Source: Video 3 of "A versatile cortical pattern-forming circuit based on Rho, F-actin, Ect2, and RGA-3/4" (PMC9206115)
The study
The authors image active Rho and F-actin at the cortex of starfish and frog oocytes and embryos, and test the roles of the Rho activator Ect2 (a GEF) and of RGA-3/4, a GAP for Rho.

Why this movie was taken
It is a dose series in starfish (Patiria miniata) oocytes filmed after meiosis. All express excess wild-type Ect2, plus untagged wild-type starfish RGA-3/4 at 0, 22 or 66 ng/µl (mRNA). GFP-rGBD reports active Rho (cyan); mCherry-UtrCH labels F-actin (orange). The movie opens on the 0 dose with F-actin at left, merge in the middle and active Rho at right; it ends with merges of 0, 22 and 66 ng/µl side by side, left to right. The frame count suggests four segments of about 90 frames, one per dose and then the comparison, with the clock restarting each time (inferred). Confocal, maximum projections of three superficial planes, 8 s apart; clock in min:s, 00:00 to 11:52. Scale bar 50 µm.

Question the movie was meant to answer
Does the amount of RGA-3/4 affect the pattern, brightness or movement of cortical active Rho and F-actin, and if so how?

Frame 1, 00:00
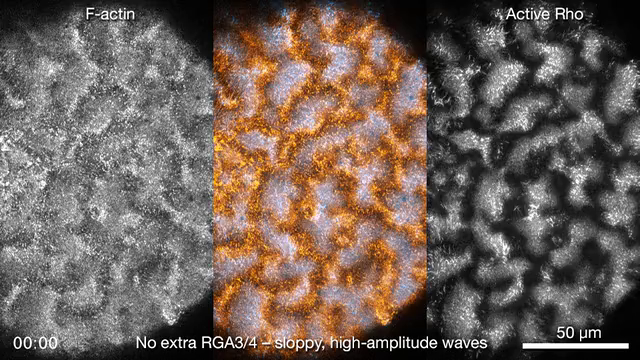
The cortex of this starfish oocyte is an excitable medium: a thin layer of actin under the plasma membrane where the GTPase Rho can switch itself on locally, spread and then be shut off. In this circuit, known from earlier work (PMC4905281, PMC12324453), the GEF Ect2 loads Rho with GTP and active Rho promotes more activation. Active Rho also drives F-actin assembly, and the F-actin feeds back with a delay to turn Rho off, in part by recruiting the GAP RGA-3/4, which speeds GTP hydrolysis. Excess Ect2 supplies the activation here, and the experiment varies the brake. In this first oocyte, only the cell's own RGA-3/4, if present, is available.

The cortex is already strongly patterned. rGBD marks active Rho in blunt, irregular patches, roughly 8–12 µm wide and often 20–30 µm long, separated by gaps with little signal. UtrCH-labelled F-actin is more evenly spread and partly overlaps the Rho patches, often brightest along one flank; the gaps look F-actin-rich in the merge mainly because Rho is missing there. Such overlap is expected if Rho stays on while actin assembles. Some Rho patches are bright on one side and fade on the other, perhaps fronts with decaying backs, but one frame cannot show travel. Fine bright threads at some patch edges are possibly microvilli or small cortical folds.

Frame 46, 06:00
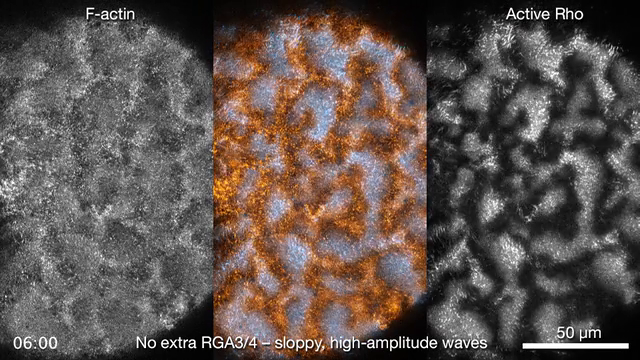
The cortex keeps turning Rho on and off in a loose rhythm: each place fires about every 92 s and stays active for about 44 s. Half a cycle later the pattern is largely reversed, with Rho-rich places dark and former gaps lit, and a cycle after that it only partly returns. These are therefore repeating states of the cortex, not fixed domains. Even without added RGA-3/4, some brake still ends each episode and lets the cortex fire again, perhaps endogenous GAPs helped by F-actin.

UtrCH-labelled F-actin supports that feedback, because it peaks about 20 s after Rho at the same place. Since Rho outlasts this delay, F-actin builds up within the later part of each Rho episode and lingers into the dark phase. Its slowly flattening contrast, with a falling mean, could be bleaching.

Over six minutes the patches stay broad and irregular and only slightly dimmer, so activation and inhibition seem roughly balanced. Patches change little in one 8 s frame, so their edges can be followed as they shift, fuse into bands or hooks, such as the curled one now in the upper cortex, and break again. No spiral dominates. Weak, late inhibition probably leaves fronts wide and ragged.

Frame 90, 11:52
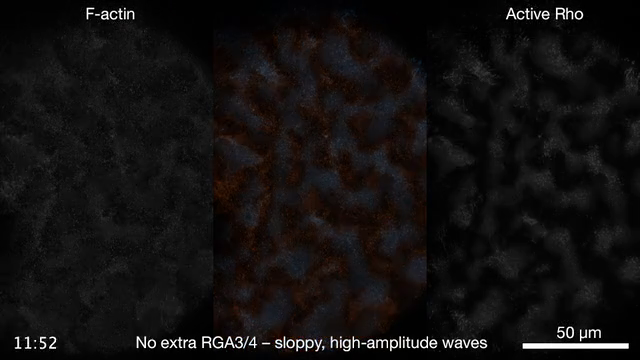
The cortex goes on cycling Rho on and off to the end of this run, with no sign of exhaustion. Until at least 10:56, rGBD patches remain nearly as bright as at 06:00, and each place still fires about every 95 s, with the layout only partly repeated from one cycle to the next. The final dimming affects both probes equally while the pattern survives, so it is a video fade-out, not Rho shutting off.

Active Rho increasingly appears in branched, joined bands as well as separate patches. Neighbouring fronts are probably merging where the cortex has recovered, but this modest shift may be chance. A straight Rho band recurs in nearly the same part of the cortex left of centre, perhaps along a fold or a locally more excitable strip. Elsewhere the patches keep rearranging, and no spiral comes to dominate.

UtrCH-labelled F-actin still rises about 20 s behind Rho and overlaps the later part of each Rho episode, so the delayed feedback is intact. This oocyte thus sets the baseline: strong, broad, poorly ordered but rhythmic Rho activity without added RGA-3/4.

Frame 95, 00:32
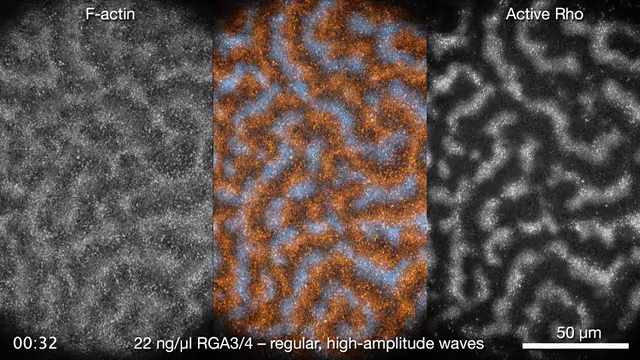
In this second oocyte, translated from 22 ng/µl RGA-3/4 mRNA, the stronger brake has organised the cortex. Active Rho now forms narrow, fairly even bands, roughly 5–8 µm wide, with clear dark gaps, in place of the first cell's broad patches. This is a comparison between cells, not a change over time, and the rising brightness of both probes is a video fade-in.

Travel can now be followed. Near the bottom of the cortex, nested Rho arcs expand outward by a few micrometres per 8 s frame, and UtrCH-labelled F-actin fills the cortex behind them, on their concave side. That order supports delayed negative feedback: Rho drives actin assembly, and RGA-3/4, probably recruited with the actin, then shuts Rho off. Faster shut-off would trim each wave's back and leave a refractory zone that spaces the next one. Elsewhere bands break and rejoin, and a few curl at their free ends, possibly as short-lived spirals. Rho still fires strongly, so this dose appears to sharpen activation without quenching it.

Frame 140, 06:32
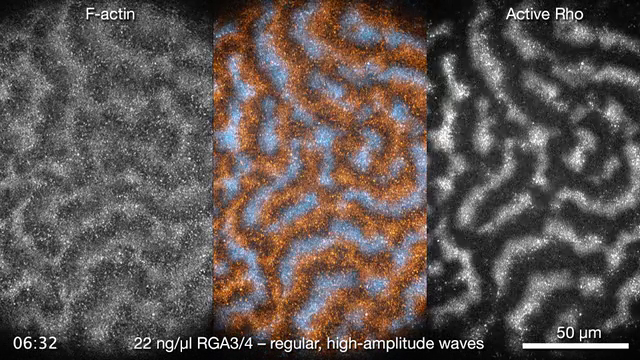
The cortex sustains high-amplitude Rho waves for six minutes in a regular rhythm: each place fires about every 68 s for about 26 s, faster and with shorter pulses than the roughly 92 s and 44 s of the first cell. The extra RGA-3/4 therefore still lets each patch recover and fire again. Every cycle largely re-creates the layout of the cycle before, so the pattern looks redrawn only when frames from different parts of the cycle are compared; its slow drift builds up over several cycles. That repeatability, with bands still roughly 17 µm apart, suggests that Ect2 restarts Rho only once F-actin and RGA-3/4 from the previous wave have fallen.

Nested arcs keep rising from near the lower edge once per cycle, which points to a lasting source there. Farther up on the right, Rho now forms a hooked core with a longer arc curving around it. Rho also fired near this spot in the preceding cycle and its arms spread outward, so the hook is one phase of a recurring source, either a turning wave end or a local pacemaker. UtrCH-labelled F-actin peaks about 20 s after Rho, filling the cortex just behind each band, as delayed inhibition predicts.

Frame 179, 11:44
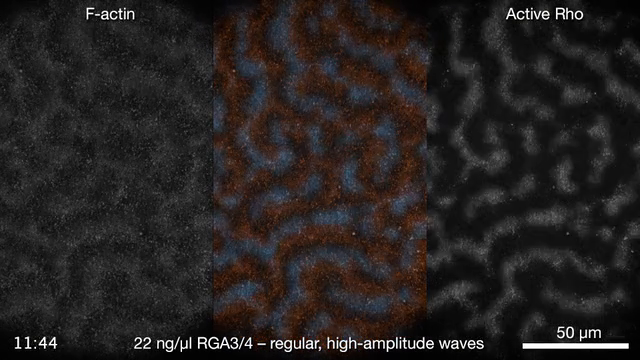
The cortex holds its wave regime to the end of this run, so translated RGA-3/4 sets a stable balance with Ect2 rather than slowly silencing Rho. rGBD bands stay narrow and evenly spaced and only slightly dimmer than at 06:32, and each place still fires every 68 s, with one cycle closely resembling the last. The final dimming hits both probes and spares the pattern, so it is again a video fade-out.

The hooked Rho core on the right is a C-shaped arc inside a longer band at 08:16 and a set of arches, loops and fragments at 10:00. Those two moments fall half a cycle apart, so the contrast is mostly phase: the region keeps going through its firing sequence each cycle, while its layout drifts slowly. Another hook lies further left at 11:44, so free wave ends occur in more than one place.

Lower in the cortex, nested fronts keep arriving once per cycle and gradually flatten from steep arches toward long, nearly parallel bands, probably as their source shifts. The middle of the cell stays more broken because fronts from several directions meet there. UtrCH-labelled F-actin still follows each Rho band by about 20 s.

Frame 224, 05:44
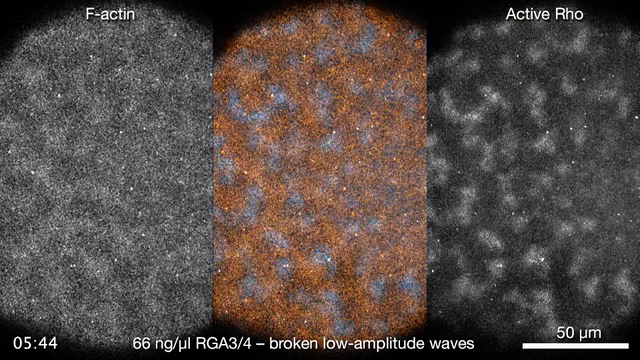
In this third oocyte, given 66 ng/µl RGA-3/4 mRNA, the cortex still fires Rho rhythmically, but in weak and broken waves. Each place fires about every 72 s for about 25 s, close to the 22 ng/µl cell, so the stronger brake has lowered the height of the Rho pulse much more than its length or rhythm. Absolute brightness may not be comparable between cells, so I rely on the weaker contrast above a raised haze.

UtrCH-labelled F-actin looks nearly even in one frame, yet it still rises about 20 s after Rho at the same place, by roughly a quarter against nearly half in the other cells. Delayed actin feedback therefore persists, in a weaker form.

Excess GAP probably raises the threshold that Ect2 must overcome, so fronts break easily. Propagation is not lost: an open ring appears low in the cortex at 01:44 and a broad, beaded arc higher up at 03:44, and each has a close counterpart one cycle earlier. Long arcs lay in mid-cortex shortly before the separate patches of 05:44, which are thus one phase of the cycle.

The cortex right of centre pulses at the same rhythm with about half the amplitude; weaker excitability or poorer focus on the curved cortex could explain this.

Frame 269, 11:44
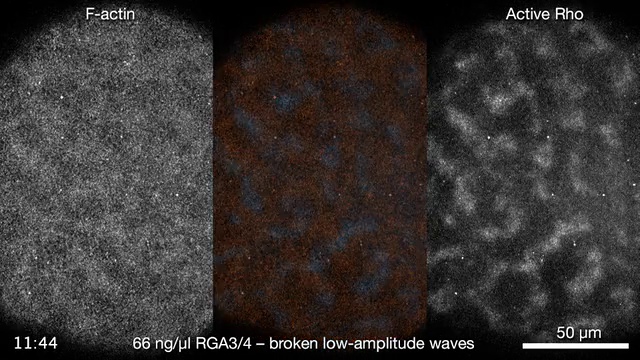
The cortex goes on firing Rho under the strongest brake tested, and its weak waves keep a steady rhythm of about 72 s. Each cycle closely repeats the layout of the one before, so excess RGA-3/4 has made Rho waves faint and gappy without making them random in time.

Rho alternates between fragments and joined fronts as the cycle turns. A hook appears in the upper cortex at 08:48, and much the same pattern stood there one cycle earlier. At 11:44 an arc about 30 µm long and a neighbouring open ring enclose Rho-poor cortex low in the cell. A similar arc was there at 10:32, one cycle earlier, and had fallen into separate patches by 10:40. Joined and broken states are therefore successive phases of a recurring wave, which probably splits where the brake leaves the front too weak. The enclosed interiors are probably refractory after a front has passed. Only the merge fades at the end, a video effect.

UtrCH-labelled F-actin still rises faintly about 20 s after Rho, so actin feedback continues under the pattern. Right of centre, faint Rho strands at 09:44 and 11:44 belong to the same weak rhythm.

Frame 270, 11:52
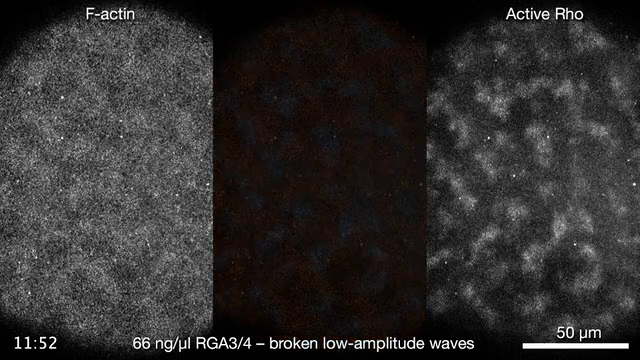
Over these 8 s, the cortex under the strongest brake breaks up a joined Rho front as it moves on. The arc low in the cell, continuous at 11:44, is now separate rGBD patches roughly 5–10 µm across, and the open ring to its left has mostly faded to scattered spots. In the upper cortex a few patches now line up as a beaded arc. Rho is therefore lost in some places while it fires in others, and the activity is not simply decaying.

The break is not a one-off failure: a similar arc fell apart in the same way between 10:32 and 10:40, one 72 s cycle earlier. Excess RGA-3/4 probably extinguishes the same weak stretches each time before Ect2 can ignite the cortex ahead, leaving only the strongest points active; stretches still refractory from the previous pulse could do likewise. Connections between patches change within one frame, about as fast as in the 22 ng/µl cell. A Rho-poor interior survives low in the cell, with patches around it, so local refractoriness probably persists. UtrCH-labelled F-actin shows only faint mottling in a single frame, and the darker merge is the video fade.

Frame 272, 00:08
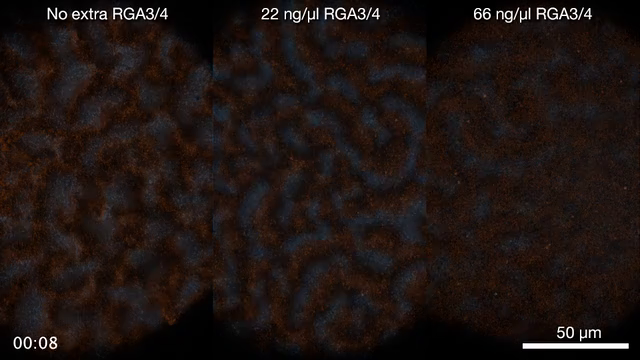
The dose series is now replayed side by side from its start, so the differences are between cells and nothing changed since 11:52; the dimness is a video fade-in. With Ect2 raised in all three cortices, added RGA-3/4 has a graded, non-monotonic effect on pattern. Without it, Rho fires in broad, blunt patches. At 22 ng/µl Rho forms narrow, longer bands separated by F-actin-rich cortex, and at 66 ng/µl only faint patches and broken arcs stand out. A moderate brake probably trims each wave's back, whereas a strong one also weakens the front itself.

Rho patches in the no-extra cell look paler because F-actin overlaps them more. F-actin lags Rho by about 20 s in every cell, but without added RGA-3/4 Rho stays on for about 44 s, well past the start of assembly, against about 25 s at either added dose. Display scaling could still add to the difference.

At 22 ng/µl, nested arcs low in the cell and a hooked band on the right are present from the start, as sources that kept recurring in that run. At 66 ng/µl, a weak Rho arc partly encloses slightly F-actin-richer cortex, in keeping with the faint delayed F-actin response seen in that cell.

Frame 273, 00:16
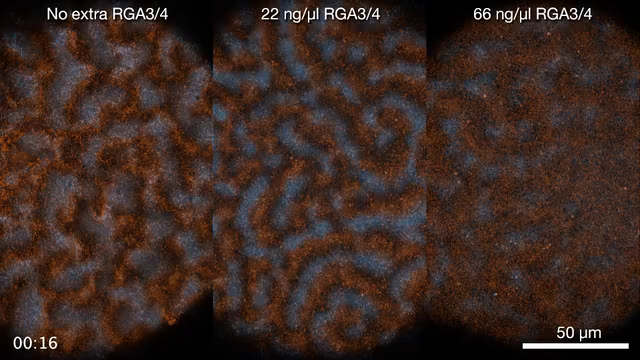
Over these 8 s Rho activity keeps its dose-dependent character in all three cortices; the overall brightening is still the fade-in, so it is not Rho or F-actin rising. With no extra RGA-3/4, the broad rGBD patches hold nearly the same places and outlines. Rho stays on there for about 44 s at a time in a cycle of about 92 s, so one frame is a small part of an episode, which fits weak, late shut-off.

At 22 ng/µl, the innermost Rho front low in the cell now reads as an open coil inside a longer arc, with F-actin-rich cortex between the turns. In this cell's own run such fronts left the lower edge once per 68 s cycle, so a lasting source lies near there. A spiral around a free wave end or a local pacemaker would both explain it. The hook on the right also survives.

At 66 ng/µl, the weak Rho arc high in the cell is now a row of faint patches. Arcs there kept forming and breaking with each 72 s cycle in the full run, as expected if excess GAP leaves fronts close to the threshold for joining.

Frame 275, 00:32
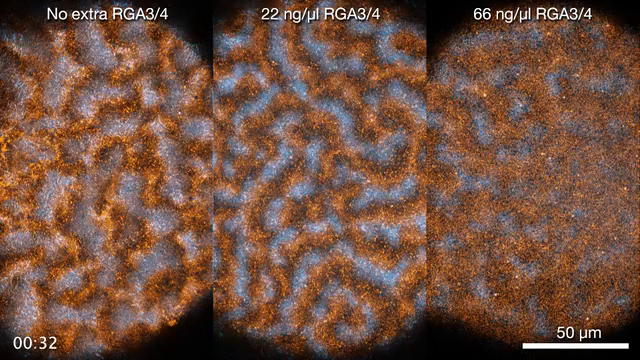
With moderate RGA-3/4, the cortex moves and reconnects its Rho fronts within 16 s, while without extra RGA-3/4 it largely keeps its patches in place. That fits the cycle lengths: 16 s is nearly a quarter of the 68 s cycle at 22 ng/µl, but only about a sixth of the cycle without extra brake. In the 22 ng/µl cell, the outer Rho arc low in the cortex has advanced a few micrometres from the front inside it, with F-actin-rich cortex still between them, as expected of successive waves from one source. The hook on the right opens out, while fragments above it join a long, wavy band, probably because fronts meet excitable cortex.

With no extra RGA-3/4, broad patches shift mainly at their edges. Near the lower cell edge, UtrCH-labelled F-actin becomes more distinct beside a persisting Rho patch, compatible with slow, delayed inhibition.

At 66 ng/µl, the pattern changes as fast as at 22 ng/µl: short Rho segments high in the cell replace the earlier faint patches, without yet joining. The fade-in exaggerates their rise, and it probably also made activity look weaker at 00:16 than it was.

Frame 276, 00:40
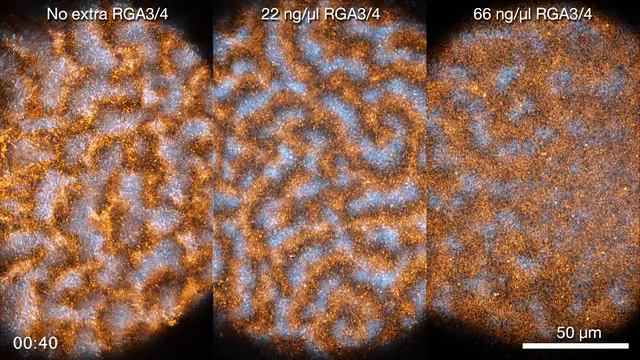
At moderate RGA-3/4, the cortex changes how its Rho fronts connect within one 8 s step. In the 22 ng/µl cell, the long wavy band breaks near its upper end, and UtrCH-labelled F-actin fills the break. The Rho patch left behind now joins the arc to its left, probably because the brake extinguished a weak link while the cortex on the other side had recovered.

On the right, that band's lower bend advances about 2–3 µm and its free end curls inward around F-actin-rich cortex. Opening and curling alternate in this region once per 68 s cycle in the full run, so this is one step of a recurring sequence. Curling is expected if a wave end turns around refractory cortex, but a full rotation is not shown. In mid-cortex, several fronts shorten into patches. Low in the cell, nested fronts persist.

Without extra RGA-3/4, broad Rho patches largely stay put, consistent with late shut-off. At 66 ng/µl, a Rho patch brightens high in the cell, and below it segments line up as a beaded U-shaped arc around a central patch. The strongest brake thus still lets pulses line up into a front, though a faint and gappy one.

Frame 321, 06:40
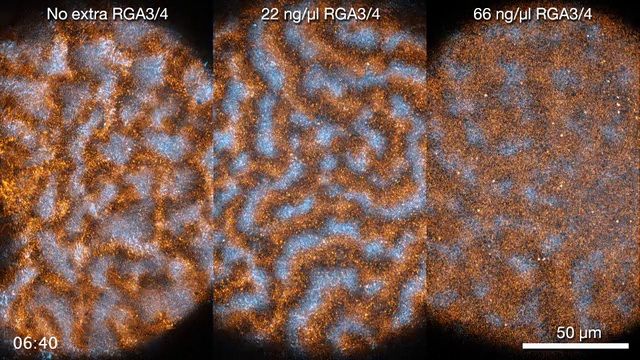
With all three cortices still firing after six minutes, each keeps the rhythm and pattern set by its RGA-3/4 dose. The brake appears to fix the cycle, about 92–97 s without extra RGA-3/4, 68 s at 22 ng/µl and 72 s at 66 ng/µl, while the layout drifts from cycle to cycle.

At 22 ng/µl, Rho bands stay narrow and bright. Nested fronts keep leaving the lower cortex once per cycle, and the coil still recognisable at 03:44 and the stacked arches at 05:36 and now are partly different phases of that sequence, on top of a slow change in shape. On the right, hooks and curls come into view and go again as the cycle turns, so their coming and going need not mean that a core is lost and re-formed. A turning wave end and a local pacemaker remain equally possible sources.

Without extra RGA-3/4, broad Rho patches are rearranged, with less repetition between cycles, and never narrow into regular bands. At 66 ng/µl, faint patches, short segments and beaded arcs alternate in place each cycle over weakly modulated UtrCH-labelled F-actin, without long continuous fronts.

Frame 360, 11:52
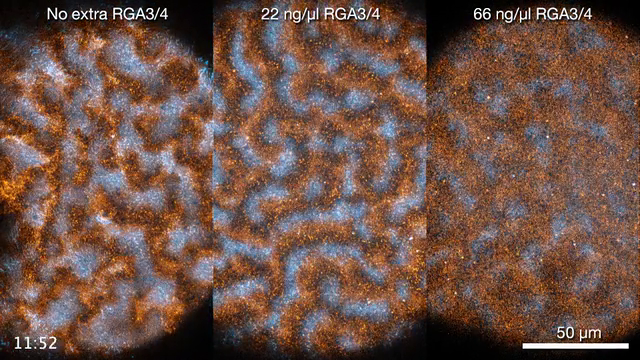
All three cortices keep the activity set by their RGA-3/4 dose to the end, so the balance of Ect2 and GAP probably fixes how Rho fires, in both rhythm and strength, while the layout slowly drifts.

Without extra RGA-3/4, broad rGBD patches split and rejoin and now form branched bands, still wide and blunt-ended. A small bright F-actin spot, possibly a fold or scar, stays in place while Rho patches come and go around it. There, at least, the pattern moves through signalling rather than by cortical flow.

At 22 ng/µl, the hooked core on the right looks clear at 08:24 and broken into arcs and short bars at other moments, but the region still fires in sequence every 68 s, so much of that contrast is phase. Stacked fronts low in the cell also persist, flatter than before, with F-actin-rich cortex behind each.

At 66 ng/µl, faint Rho patches and arcs keep recurring every 72 s over F-actin that looks nearly even in any one frame but still follows Rho weakly.

In these cells, moderate RGA-3/4 shortens Rho pulses and sharpens them into regular waves, whereas more weakens and fragments them. With one oocyte shown per dose, cell-to-cell variation remains possible.

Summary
The oocyte cortex is an excitable medium. In the accepted model, Ect2 switches Rho on with self-amplification, Rho drives actin assembly, and F-actin with RGA-3/4 switches Rho off after a delay (PMC4905281, PMC12324453). With Ect2 raised throughout, each oocyte kept its own rhythmic regime for nearly 12 minutes, and F-actin followed Rho by about 20 s in all three.

Without extra RGA-3/4 (first segment, 00:00–11:52), Rho fired in bright, broad, blunt patches about every 92–97 s, each place staying on for about 44 s, so that F-actin overlapped the later part of each episode. The layout only partly repeated between cycles.

At 22 ng/µl, Rho formed narrow bands roughly 17 µm apart that fired every 68 s for about 26 s, with F-actin behind each front (00:32). Each cycle closely repeated the last. Nested fronts low in the cell and hooks on the right (06:32) were recurring parts of that cycle.

At 66 ng/µl, Rho fired weakly every 72 s, again for about 25 s. Joined arcs and scattered patches alternated: the arc at 11:44 broke within 8 s, as a similar one had a cycle earlier. F-actin still followed, by about a quarter rather than nearly half.

The replay (00:08–11:52) showed these differences side by side. Fades at segment ends were video effects.

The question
Yes: pattern, apparent brightness and timing all differ with RGA-3/4 dose, and not in a simple downward direction. From 0 to 22 ng/µl, pulses shorten and cycles become faster and more regular while Rho stays bright (00:00, 06:32). From 22 to 66 ng/µl, timing hardly changes, but Rho contrast falls and waves fragment (11:44). The side-by-side frames at 00:32 and 11:52 show the patterns best. A companion series with tagged RGA-3/4 shows a similar shift: cycles of about 108, 60 and 56 s at 25, 75 and 200 ng/µl.

The movie answers clearly for pattern and rhythm, but only partly for brightness and speed. Display scaling is unknown. At 22 ng/µl fronts travel at roughly 0.2–0.3 µm/s, but a speed difference between doses is not settled. One oocyte per dose, without protein levels, cannot show variation or prove mechanism.

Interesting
1. Rho carries fine, bright threads without extra RGA-3/4 (00:00), but looks smoother at both added doses. The companion series shows threads at its lowest, nearly ineffective dose and not at higher ones. Prolonged Rho activity might build microvilli or folds. Low to moderate confidence, because focal depth could differ. Test with a membrane marker and z-stacks, or electron microscopy, across doses.

2. The two steps of dose do different things: the first shortens Rho pulses (44 to 26 s), the second lowers their contrast without shortening them further. Perhaps moderate RGA-3/4 mainly speeds shut-off behind the front, while excess also opposes ignition. The timing is well supported; the cause is a guess. Test with calibrated Rho and RGA-3/4 signals over more doses, and by depolymerising actin at each.

3. At both added doses, each cycle closely re-creates the previous layout, more so than without extra RGA-3/4. Lasting sources, perhaps turning wave ends or local pacemakers, may hold the pattern in place, as with the fronts rising low in the 22 ng/µl cell. Recurrence is well supported; rotation is not shown. Test by tracking wave phase and free ends at shorter intervals, and imaging Ect2 and RGA-3/4 at the sources.

